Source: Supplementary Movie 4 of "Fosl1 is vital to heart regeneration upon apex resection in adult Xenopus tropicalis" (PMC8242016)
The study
The authors cut off the tip (apex, about 14% of the ventricle) of the heart in adult male Xenopus tropicalis, about 6 months old, and follow the heart over the next days to weeks by histology, cell-proliferation labelling, gene expression and filming of beating hearts.

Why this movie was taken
It is one of a set of four films of whole hearts: sham-operated, and 7, 14 and 30 days after resection. This one is the 30-day resected heart. The frog was anaesthetised on ice, and the heart was quickly taken out, cleaned of blood clot and kept in culture medium. No transgene, dye or fluorescent marker is mentioned for this film; it appears to be in natural colour on a bright background. Single view, Leica M205FA stereo microscope. Beats were counted per 20 s; no clock is printed and the frame interval is not given. Scale bar 1 mm (bottom right).

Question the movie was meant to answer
What do the shape and the beating of the isolated heart look like 30 days after apex resection?

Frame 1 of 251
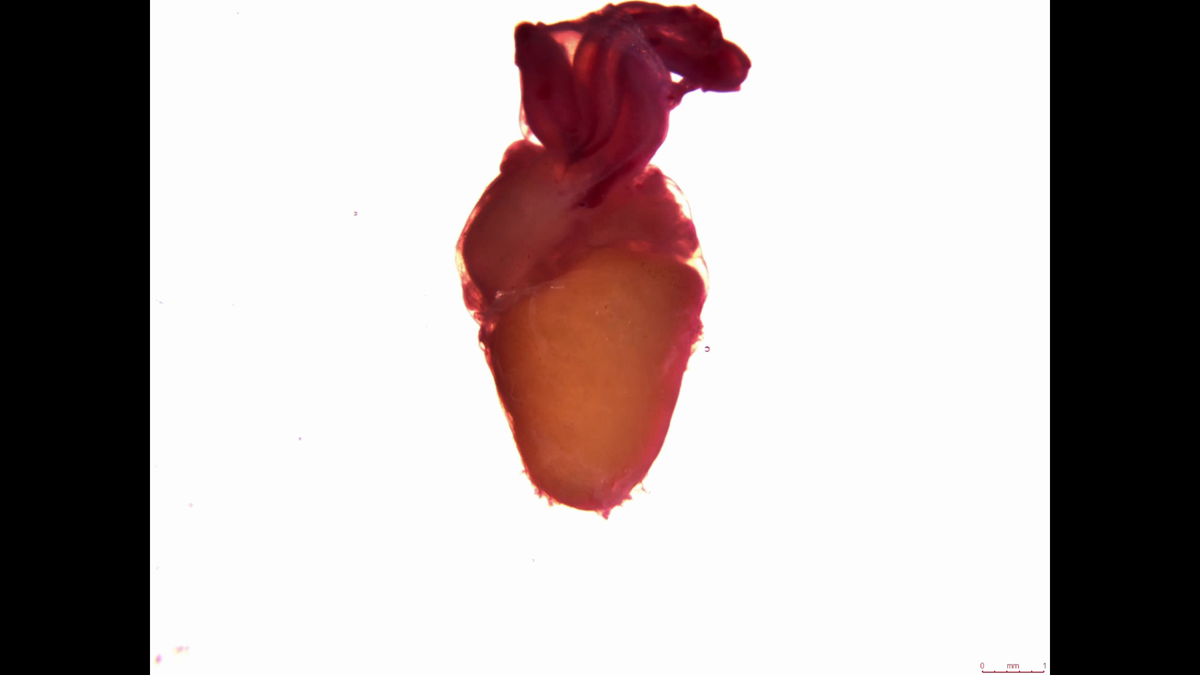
This is a whole adult frog heart, with two thin-walled atria feeding a single muscular ventricle, which ejects through the conus arteriosus into the paired arterial arches. Normally, pacemaker cells in the sinus venosus start each beat. Excitation crosses the atria, is slowed in the atrioventricular canal muscle, then spreads through the ventricle's spongy, trabeculated muscle from base to apex, as mapped in adult Xenopus laevis (PMC3439475), so the atria contract first and top up the ventricle. Because this rhythm is intrinsic to the muscle, an excised heart can keep beating without nerves. The film asks whether a ventricle that lost its apex 30 days earlier has a closed, near-normal shape and contracts as a whole, tip included.

The ventricle is now a tapered cone about 4 mm long with a blunt, rounded, continuous outline at its tip, so the wound appears closed. Small tissue tags fringe the apex; they are probably remnants of adhesions to the pericardium or of repair tissue. Surface shape cannot tell new muscle from scar. The ventricle looks paler than the dark atria and vessels above. Its thick wall may simply scatter more light, or it may hold less blood than they do; the frame cannot separate these. Nor can a single frame fix the phase of the beat.

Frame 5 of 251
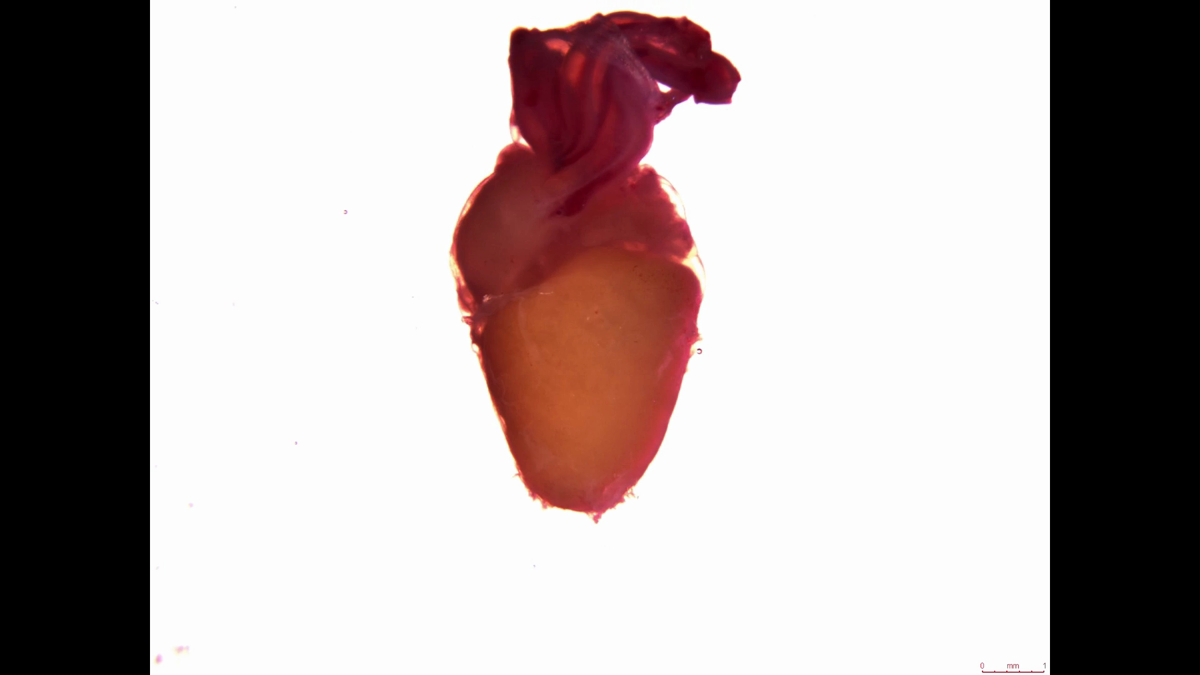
The outflow tract changes shape here, while the ventricle shows no clear squeeze. The arterial arches sink toward the heart by roughly 0.2 mm, almost all in the second half, and fold closer together, narrowing the gap between them. The base of the conus slides obliquely toward the larger atrium, about 0.1 mm down and 0.2 mm sideways beyond the sway that the whole heart shares with nearby bath particles. The outflow tract has therefore shortened or tilted relative to the chambers.

In frogs the conus has its own cardiac muscle and contracts after the ventricle, so this could be late conus contraction or elastic recoil of the arteries as ejection ends. Passive tilting as the heart rocks is equally possible.

The ventricle keeps its length, its pale wall and its rounded tip. Its lower half widens by just under 0.1 mm, or 2–3%, which would fit the end of relaxation or some filling, though slight rotation would look the same. The atria stay round and show no emptying. These frames therefore do not yet test whether the apex contracts with the rest.

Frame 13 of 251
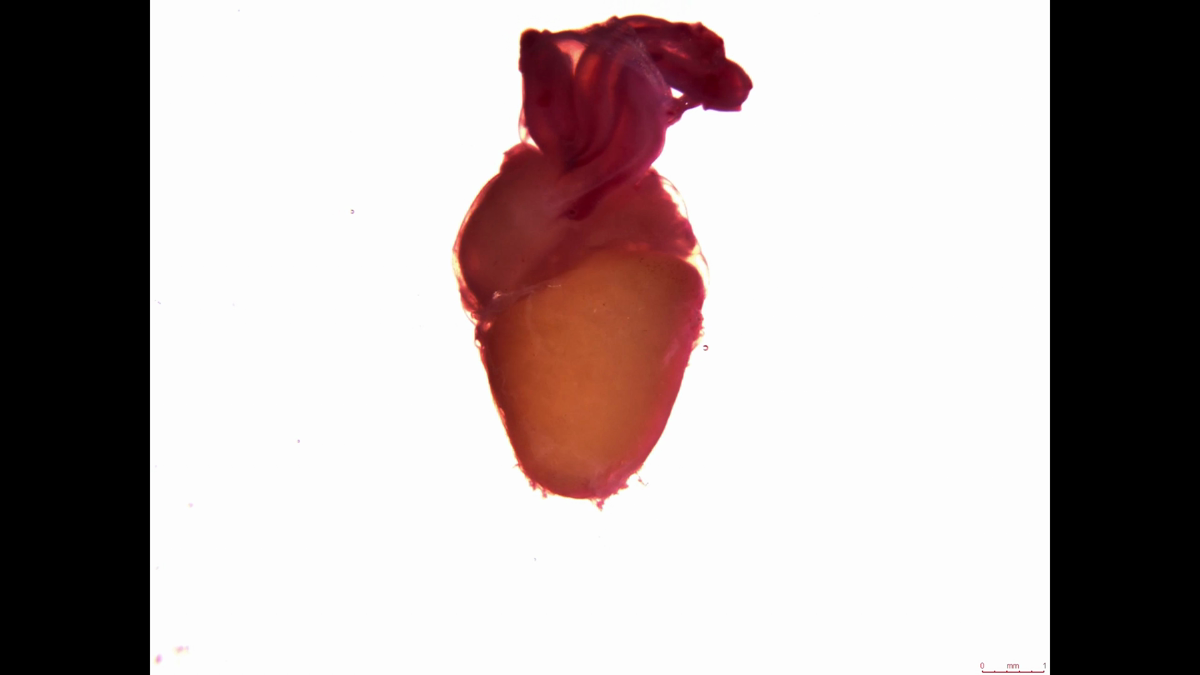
The heart runs through one ordered beat here: the atria contract first, then the ventricle. The atrial walls draw inward, flattening the larger atrium's upper shoulder and pulling away from the thin membrane beside them. The ventricle's tip then rises by about 0.23 mm while the smaller atrium rounds out again and the larger one has barely begun to. The base also lifts slightly, more beside the larger atrium, so true shortening is nearer 0.15 mm, or 3–4% of length, and the lower half thickens a little. That order fits slow conduction through atrioventricular muscle.

The rounded tip rises toward the base with its tissue tags, and no bulge appears there, so the repaired end is at least carried along with the contraction. Healthy muscle above could pull up a passive scar in the same way, so active shortening at the apex is not shown.

The arterial arches sink about 0.2 mm further during atrial contraction, then rise and splay apart as the ventricle shortens, probably pushed up or distended by ejection. The conus base reverses its slide at the same time. Sinking that continues through atrial contraction could be arterial recoil, slow conus contraction or a pull from the atria; the timing does not separate them.

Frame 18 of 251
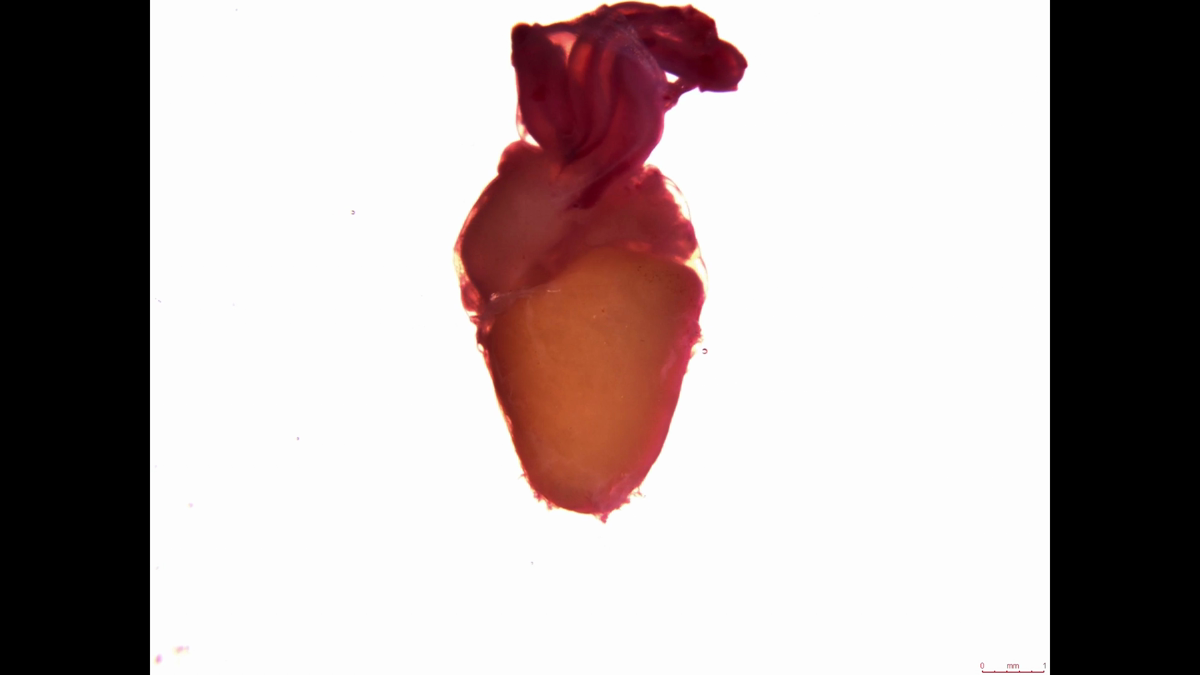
The ventricle is relaxing after its contraction and returns to its longer shape. The repaired tip moves away from the base by about 0.24 mm while the base also drops slightly, so the ventricle lengthens by nearly 0.2 mm, or 4–5%. Its lower half narrows by about 0.16 mm, or 5%, as it lengthens. Most likely the trabeculated muscle is releasing tension and recoiling elastically to a longer, slimmer shape, with little filling yet. The larger atrium's upper shoulder rounds out meanwhile, so the atrium is probably relaxing and beginning to refill.

The tip descends with its tissue tags and keeps its smooth, rounded outline, with no local bulge or lag. The closed apex therefore follows both shortening and relaxation, as either muscle or a compliant scar would.

The arterial arches keep rising, by a further 0.3 mm, while particles in the bath stay nearly still, so movement of the bath is not the cause. About half of this rise comes before the tip has descended far and half as the ventricle lengthens. Ejection alone cannot explain the later part; relaxation and lengthening of the conus probably contribute.

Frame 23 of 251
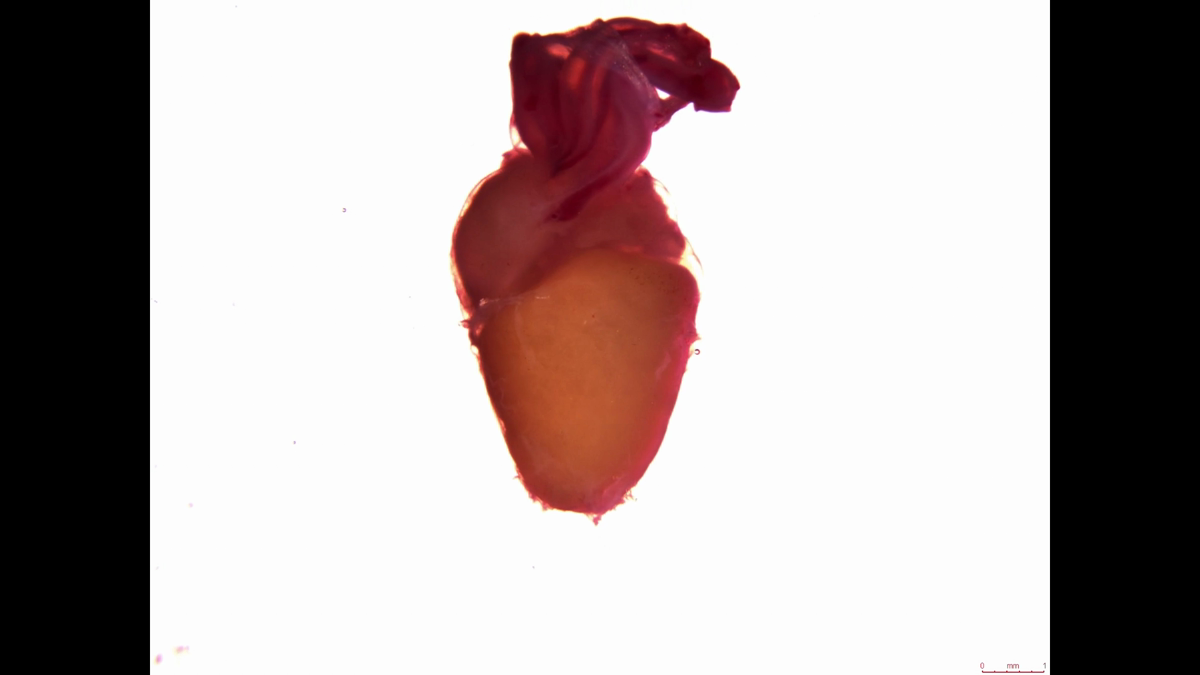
The heart is starting its next beat: the atria contract again while the ventricle stays relaxed. The bulging upper shoulder of the larger atrium flattens and both atrial walls pull away from the thin membrane around them, as they did before the previous ventricular squeeze. This repeat supports a regular rhythm started above the ventricle.

The ventricle's lower half widens by about 0.1 mm, or 3%, nearly all of it while the atrial shoulder is still round. It may be drawing in fluid or finishing its relaxation, although slight rotation could widen its outline too. No further swelling comes with atrial contraction, so any top-up from the atria is small.

The arterial arches sink by about 0.3 mm and fold together, and the base of the conus slides toward the larger atrium. This begins while the atrial shoulder is still round, so atrial contraction cannot have started it. Arterial recoil remains possible, but late conus contraction fits this timing too.

The ventricle's tip hardly moves while the groove beside the larger atrium drops by about 0.1 mm, so the ventricle is probably tilting. Its closed, rounded apex is at rest and gives no new test of contractility.

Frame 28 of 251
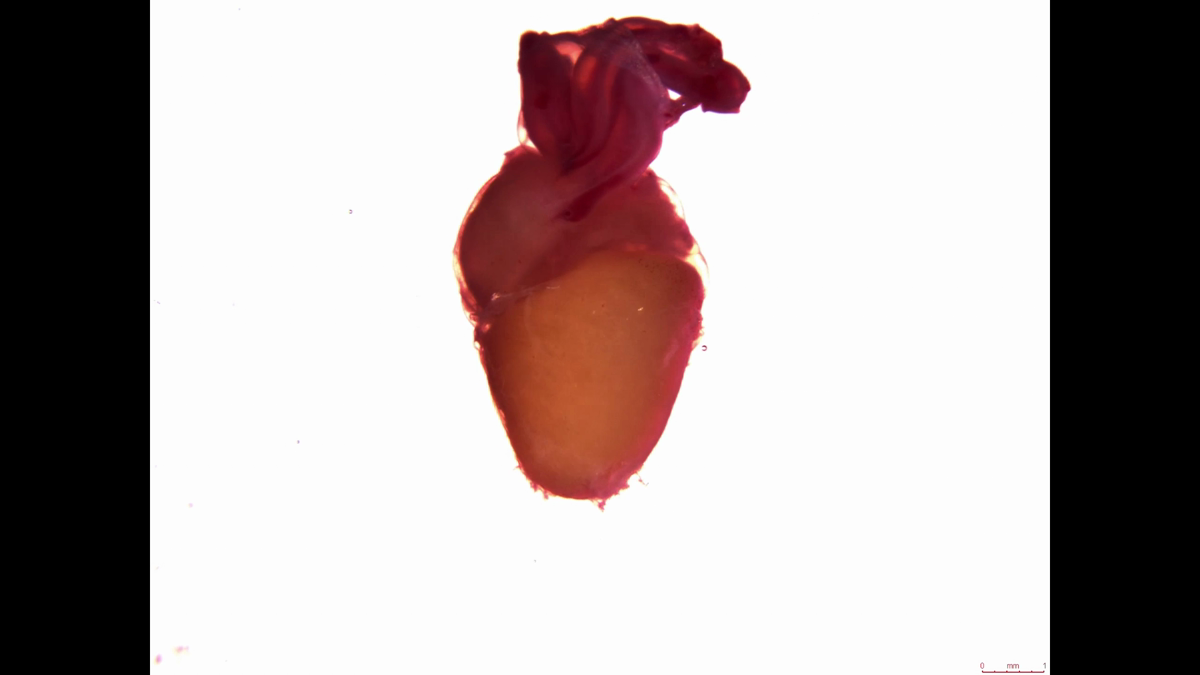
The ventricle now contracts a second time, after the atria, so the same order of activation has occurred in two successive beats. Its tip stays put while the arterial arches finish sinking, then rises by 0.2–0.25 mm. The base beside the larger atrium lifts by about 0.1 mm or more, while the opposite edge rises only about 0.04 mm. The tip's travel is therefore partly tilting, and true shortening is nearer 0.1–0.2 mm, or 3–4%. The lower half thickens slightly instead of narrowing. The two shortened states are about 15 frames apart, but without a frame interval this gives no rate.

The upper side wall puckers as the ventricle shortens, probably because its outer covering folds over the contracting muscle. The rounded tip again moves without bulging, so the repaired apex withstands repeated contractions; whether it generates force itself remains open.

The arches reverse, rising and splaying as the ventricle shortens, which supports ejection or an upward push as part of the cause. The smaller atrium has begun to round out again, while the larger one still stands away from its membrane. Bath particles share most of the sideways shift and return as the ventricle contracts, so it is a beat-linked sway of heart and medium.

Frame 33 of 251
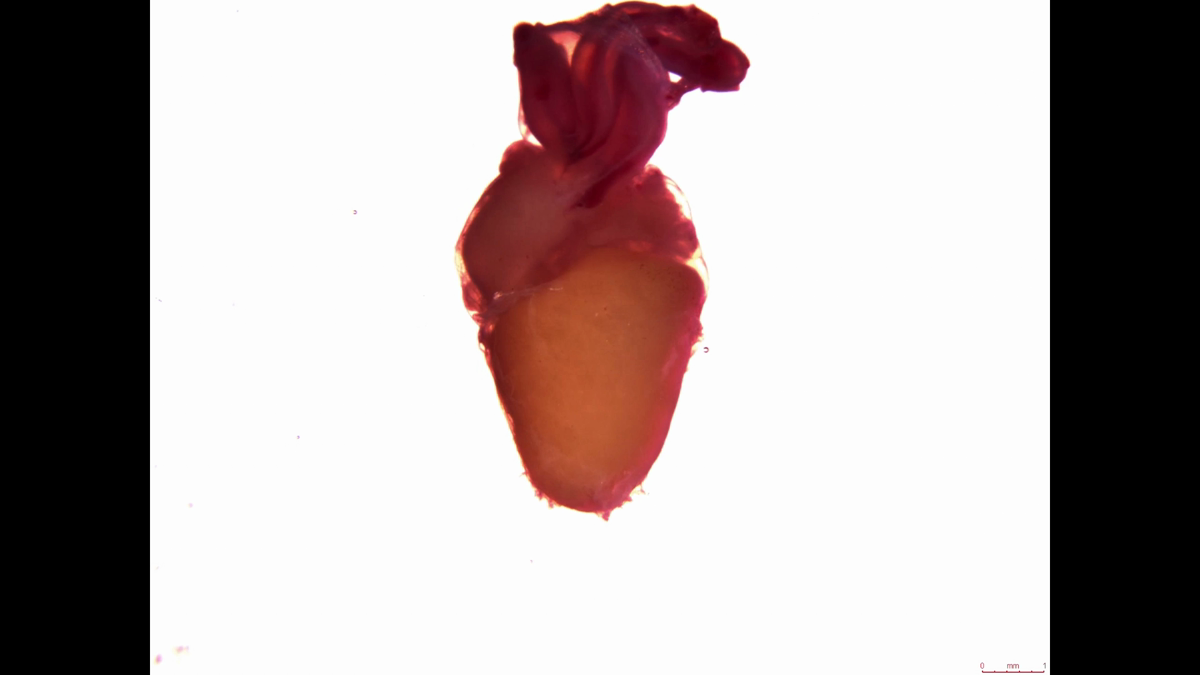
The ventricle relaxes after its second contraction, and this repeats the previous recovery. The shoulder of the larger atrium rounds out while the ventricle is still short, so the atria probably relax, and perhaps refill, before the ventricle lets go. The repaired tip then descends by about 0.2 mm while the base hardly moves, returning the ventricle nearly to its resting length.

The ventricle's lower half narrows by about 0.15 mm, or 5%, as it lengthens. Much of this recovery may therefore be a change of shape by elastic recoil, with little filling; slight rotation could also narrow its outline.

The apex moves down with its tags and keeps a smooth, closed outline, showing repeatable motion but still not separating new muscle from compliant scar.

The arterial arches begin rising before the tip descends and continue afterward, by about 0.3 mm in all, while bath particles barely move in that direction. Late ejection followed by lengthening of the conus would explain both parts, though neither is seen directly.

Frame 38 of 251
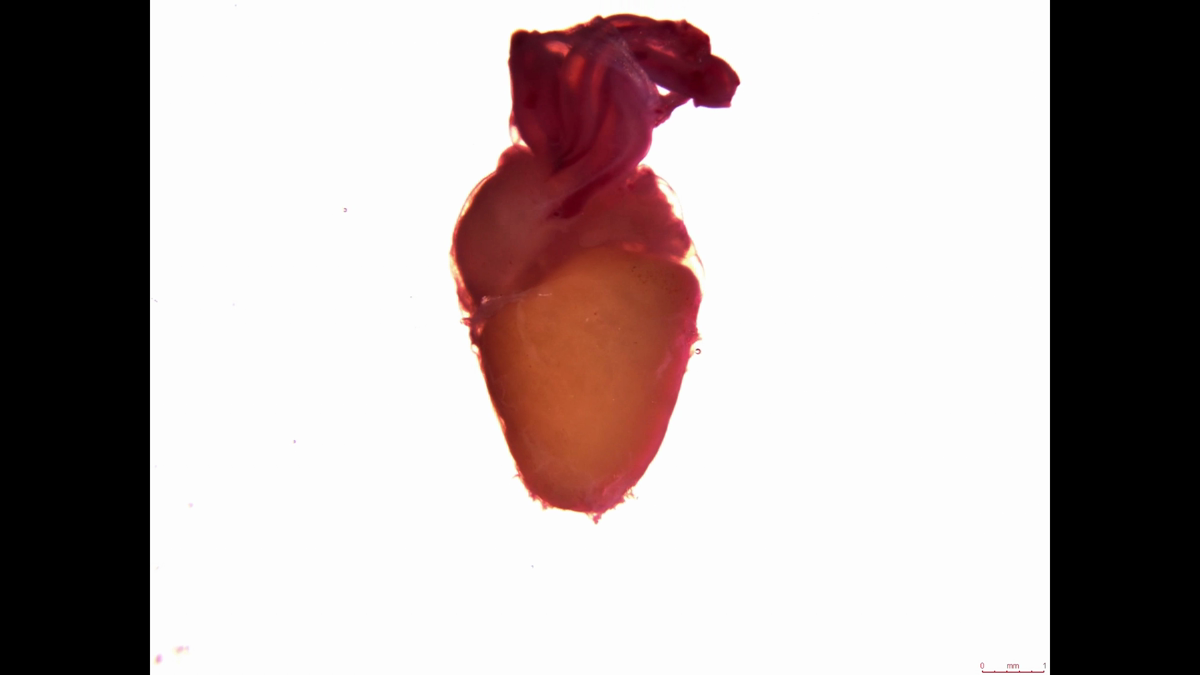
The outflow tract begins its third descent while the ventricle rests between beats. The arterial arches sink by about 0.25 mm, slowly at first and then faster, and the gap between them narrows. The base of the conus slides obliquely past the atria by roughly the same amount, beyond the sideways sway shared by the heart and bath particles.

The atria remain mostly round, with at most a slightly wider gap to the membrane at the larger atrium's shoulder, so their next contraction may only be starting. It is therefore unlikely to begin this movement. Movement of the conus base itself favours conus muscle shortening after ventricular relaxation, though recoil of stretched arteries could pull on it too. The previous descent came about 15 frames earlier, so the outflow movement keeps step with the beat.

The ventricle's lower half widens by about 0.1 mm, or 3%, while its tip stays within 0.03 mm, so the ventricle may be filling passively or finishing its relaxation before the atria contract; rotation remains an alternative. Its apex is closed, rounded and at rest, so this pause offers no new test of the repair.

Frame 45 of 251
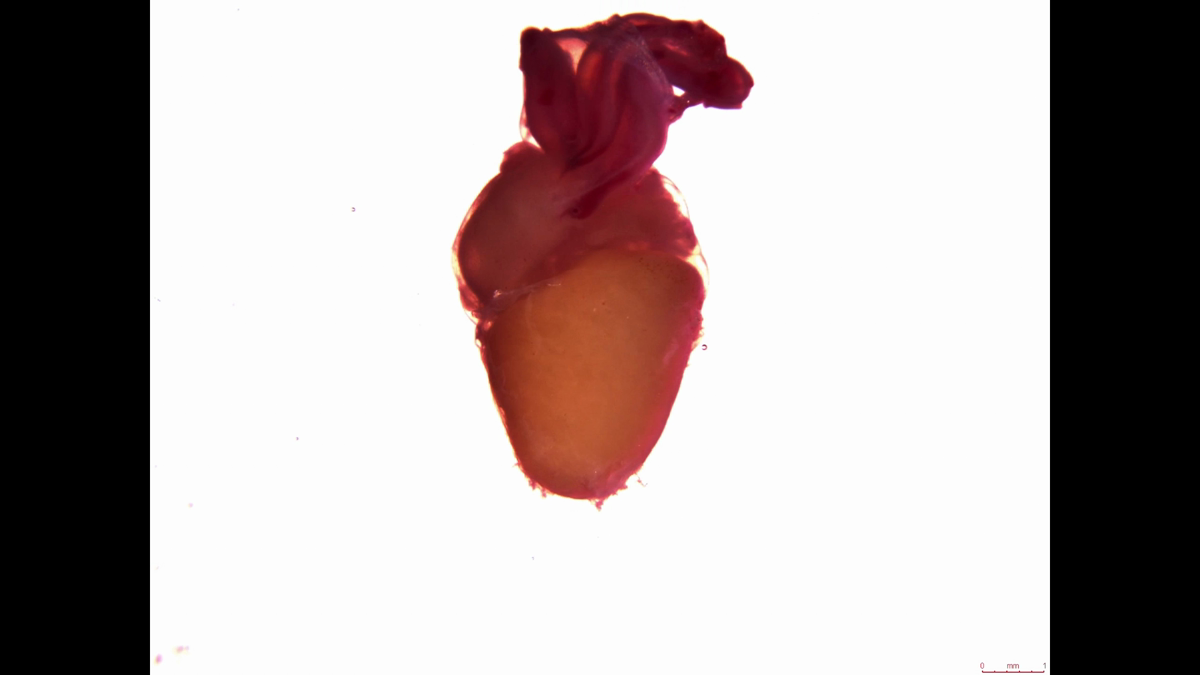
The heart completes a third ordered activation: the atria contract, then the ventricle. The larger atrium's shoulder, still round in the last note, flattens and pulls away from its membrane while the ventricle remains long. The ventricle then shortens, and the shoulder rounds out again before the ventricle relaxes, so atrial relaxation overlaps ventricular contraction. Shortening again comes about 15 frames after the previous one, which supports steady pacemaking and conduction.

The repaired tip dips slightly, then rises by roughly 0.25 mm. The atrioventricular groove beside the larger atrium also lifts, while the opposite base corner moves less. Part of the tip's ascent is therefore probably tilting of the ventricle, and its travel overstates true shortening. The apex keeps its rounded outline without bulging, but could still be muscle or compliant scar.

The arterial arches finish sinking during atrial contraction, then rise and part as the ventricle shortens, consistent with ejection or an upward push. Bath particles share most of the sideways shift.

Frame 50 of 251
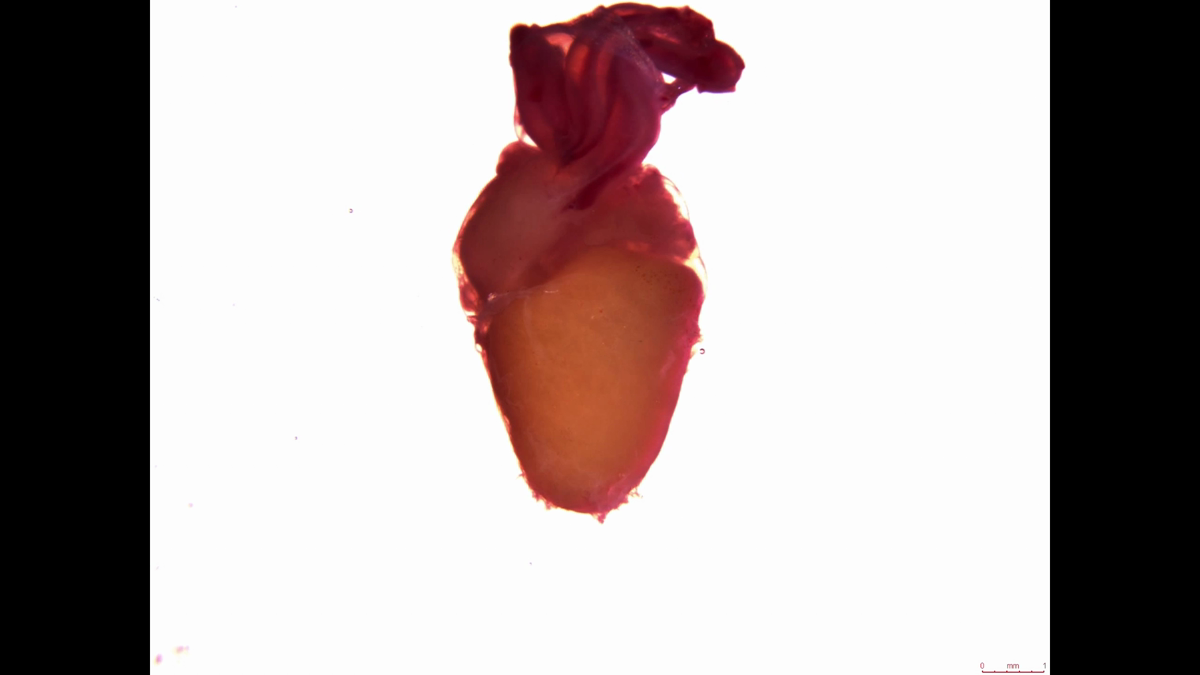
The ventricle relaxes after its third contraction, and the outflow tract again starts to recover first. The arterial arches rise by about 0.25 mm, mostly before the midpoint of the interval, while the repaired tip descends by about 0.2 mm at a more even pace until its end. The base of the conus rises only about half as far as the arches, so the outflow tract is probably also lengthening or straightening, through late filling, muscle relaxation or both, though some swing could contribute.

The atrioventricular groove beside the larger atrium drops by 0.05–0.1 mm and the opposite base edge by about 0.05 mm, so the whole ventricle settles slightly. Measured from either side, it still lengthens, by roughly 0.1–0.2 mm, and its lower half narrows by just over 0.1 mm. True relaxation, probably elastic recoil to a slimmer shape, therefore accompanies the settling. The gap between the smaller atrium and the ventricular shoulder widens while that atrium stays round, so it is more likely stretched open than emptied.

The apex keeps its smooth, closed outline without bulging: a third repeatable cycle, but still no test of muscle against compliant scar.

